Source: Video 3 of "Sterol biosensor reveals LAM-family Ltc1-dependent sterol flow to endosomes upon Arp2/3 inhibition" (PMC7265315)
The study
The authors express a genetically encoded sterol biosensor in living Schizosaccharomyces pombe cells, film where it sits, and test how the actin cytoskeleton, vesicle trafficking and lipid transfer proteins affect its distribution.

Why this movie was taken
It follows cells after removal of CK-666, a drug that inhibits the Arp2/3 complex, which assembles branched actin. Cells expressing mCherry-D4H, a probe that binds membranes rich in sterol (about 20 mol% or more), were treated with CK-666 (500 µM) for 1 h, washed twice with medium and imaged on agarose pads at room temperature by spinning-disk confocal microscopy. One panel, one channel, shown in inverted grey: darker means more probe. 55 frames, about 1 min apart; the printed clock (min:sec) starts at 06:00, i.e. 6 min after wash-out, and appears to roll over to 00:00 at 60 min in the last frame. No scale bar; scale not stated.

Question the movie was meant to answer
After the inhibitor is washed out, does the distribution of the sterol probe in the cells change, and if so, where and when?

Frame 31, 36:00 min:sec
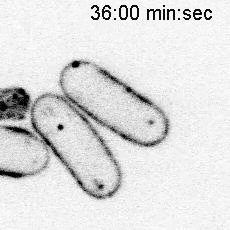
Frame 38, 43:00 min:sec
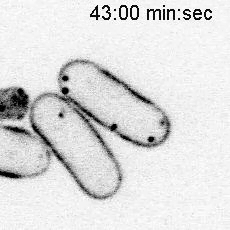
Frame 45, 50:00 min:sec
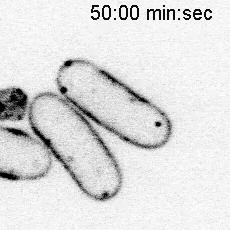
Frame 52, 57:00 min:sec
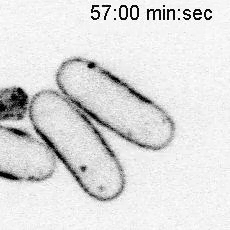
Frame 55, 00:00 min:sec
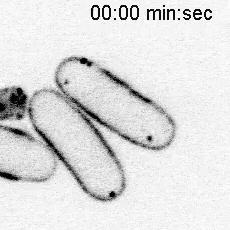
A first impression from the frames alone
Lateral sterol sharpens into discrete stretches after the overall membrane label has levelled off. Seen: after about 24-30 min the outline stops gaining much label overall, yet its pattern keeps changing. The sides resolve into dark stretches with recognisable ends, kept in nearly fixed places for the rest of the movie, while poles pale slightly. Inference: this looks like sorting or selective retention inside the membrane rather than continued bulk filling. Eisosomes, cortical ER contacts, local removal at poles, or dilution by new membrane could each do it. Lateral diffusion would be expected to blur such borders, so something probably maintains them.

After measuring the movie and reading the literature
Returning sterol probe favours sides of yeast cells
In the two fission yeast cells that could be measured, a sterol probe returning to the surface after an actin drug was washed out became steadily stronger along the sides than at the ends over about half an hour, for a reason this movie cannot show.

The decisive tests of cause (ER, Ltc1, Pil1 or exocytosis markers, FRAP, mutant wash-outs) cannot be made from these files. What follows is a description of two cells, with mechanism untested.

Blocking Arp2/3 empties the plasma membrane of the sterol probe, and after wash-out the probe returns. The paper calls this fully reversible. The first reader noticed that the returning label grows more uneven. In 2 of 2 measurable cells that is true: outline label rose 9-16% while relative unevenness rose 1.5- to 2-fold, and the rise survives clipping of bright dots. With dots trimmed, the pole/side ratio fell from 0.96 and 0.98 at 27 min to 0.66 and 0.61 at 60 min. Four of four sides gained before about 42 min, and four of four poles fell after it. On the one contact-free side, focus or tilt is unlikely, because integrated signal differs at similar width.

Much of the rest needs correcting. Total label had not levelled by 30 min. Stretches do not generally become more discrete: gaps fill on two of four sides, barely change on one, and deepen on one that touches a neighbour. Of the two ends on the free side, one stays put and the other drifts inward with a poorly defined, mostly wider edge. Fine pattern correlates only weakly over time.

The favoured reading is side-directed delivery or retention of sterol, followed by clearing of poles as growth resumes. Sides gain while cells lengthen only 2-3%, and an untreated ltc1Δ cell shows the same geometry with hardly any growth, which the authors ascribe to failed removal of sterol from side membrane. But the lower cell's right-hand pole loses most label before growth speeds up, and another pole rises in the first phase. An ordinary return to the varied wild-type pattern is nearly as likely: one of two V1 cells is as pole-poor as the upper cell through most of recovery, and published wild-type values scatter as low. Eisosomes are a weak candidate because Pil1 and D4H do not colocalise in wild type. A diffusion barrier is not implied if the probe exchanges with the cytosol.

In print, side stretches after recovery are visible in Fig 2B and Fig 4C, while the recovered cell in Fig 3E looks fairly even. None is described or plotted as a time course. Nearest is the source paper itself, with membrane-flow depletion of proteins at poles as a related idea. What remains new is a small time course in two cells: a modest new case of a known kind.

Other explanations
1. Ordinary return to the varied wild-type pattern, with pole dilution or clearing by new membrane (about 35%). For: wild type ranges from homogeneous to slightly pole-depleted; 1 of 2 V1 cells has 0.71-0.80, the same as the upper cell for most of recovery; the published wild-type scatter reaches about 0.5 (Fig 5C); late polar loss accompanies growth. Against: side gain precedes most growth. The flow review says lipids diffuse at 1-20 µm²/s and should mix unless held in microdomains.

2. Eisosomes (about 7%). For: immobile and lateral. Against: no Pil1/D4H colocalisation in wild type; short scattered filaments do not match broad zones whose gaps fill on 2 of 4 sides. No eisosome marker here.

3. Probe accessibility or leaflet change instead of sterol movement (about 8%). D4H and filipin differ at poles. Not separable here.

4. Artefact (about 5% for the free side). Against: similar widths with different integrals, sides rising while poles fall, 4-12% near-saturated samples. Three of four sides touch or nearly touch neighbours and may be inflated.

The first reader's diffusion argument is not secure: if the cytosolic probe exchanges, continual local supply and removal would maintain a gradient without any barrier.

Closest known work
PMC7265315 (opened) is the nearest: side-enriched, pole-poor D4H in ltc1Δ and mildly in growing wild type; lateral stretches visible in recovery images. What is left as new is only the measured time course in 2 cells: sides gain first, pole/side falls from about 1 to about 0.6.

PMC10078680 (opened, passages): secretion-induced membrane flow clears slowly exchanging proteins from fission yeast poles; doubts that lipids pattern this way.

PMC11437197 (opened, passages): Rga4, Rga6 and tandem ritC depleted from poles; same geometry, different molecules.

PMC8448446 (primary flow paper): attempted, not in the open collection.

PMC11449445 and PMC10746211: listing only, not opened.

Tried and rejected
- Threshold segmentation merged all cells; replaced by fitted outlines.
- Frames before about 18 min not used for pattern: dots dominate and fits are poor.
- My earlier statement that both ends of the free side are fixed was narrowed to one end.
- My earlier statement that stretches merge was narrowed to 2 of 4 sides after measuring all sides.
- My earlier comparison to an ltc1Δ-like end state was demoted: the values overlap wild type for most of recovery.
- V6 short cell and V2 right cell were mis-fitted and excluded (a check picture).
- Shape kinks as edges: no outline step beyond about 0.5 px at ±29 px.
- No statistics possible with 2 cells.

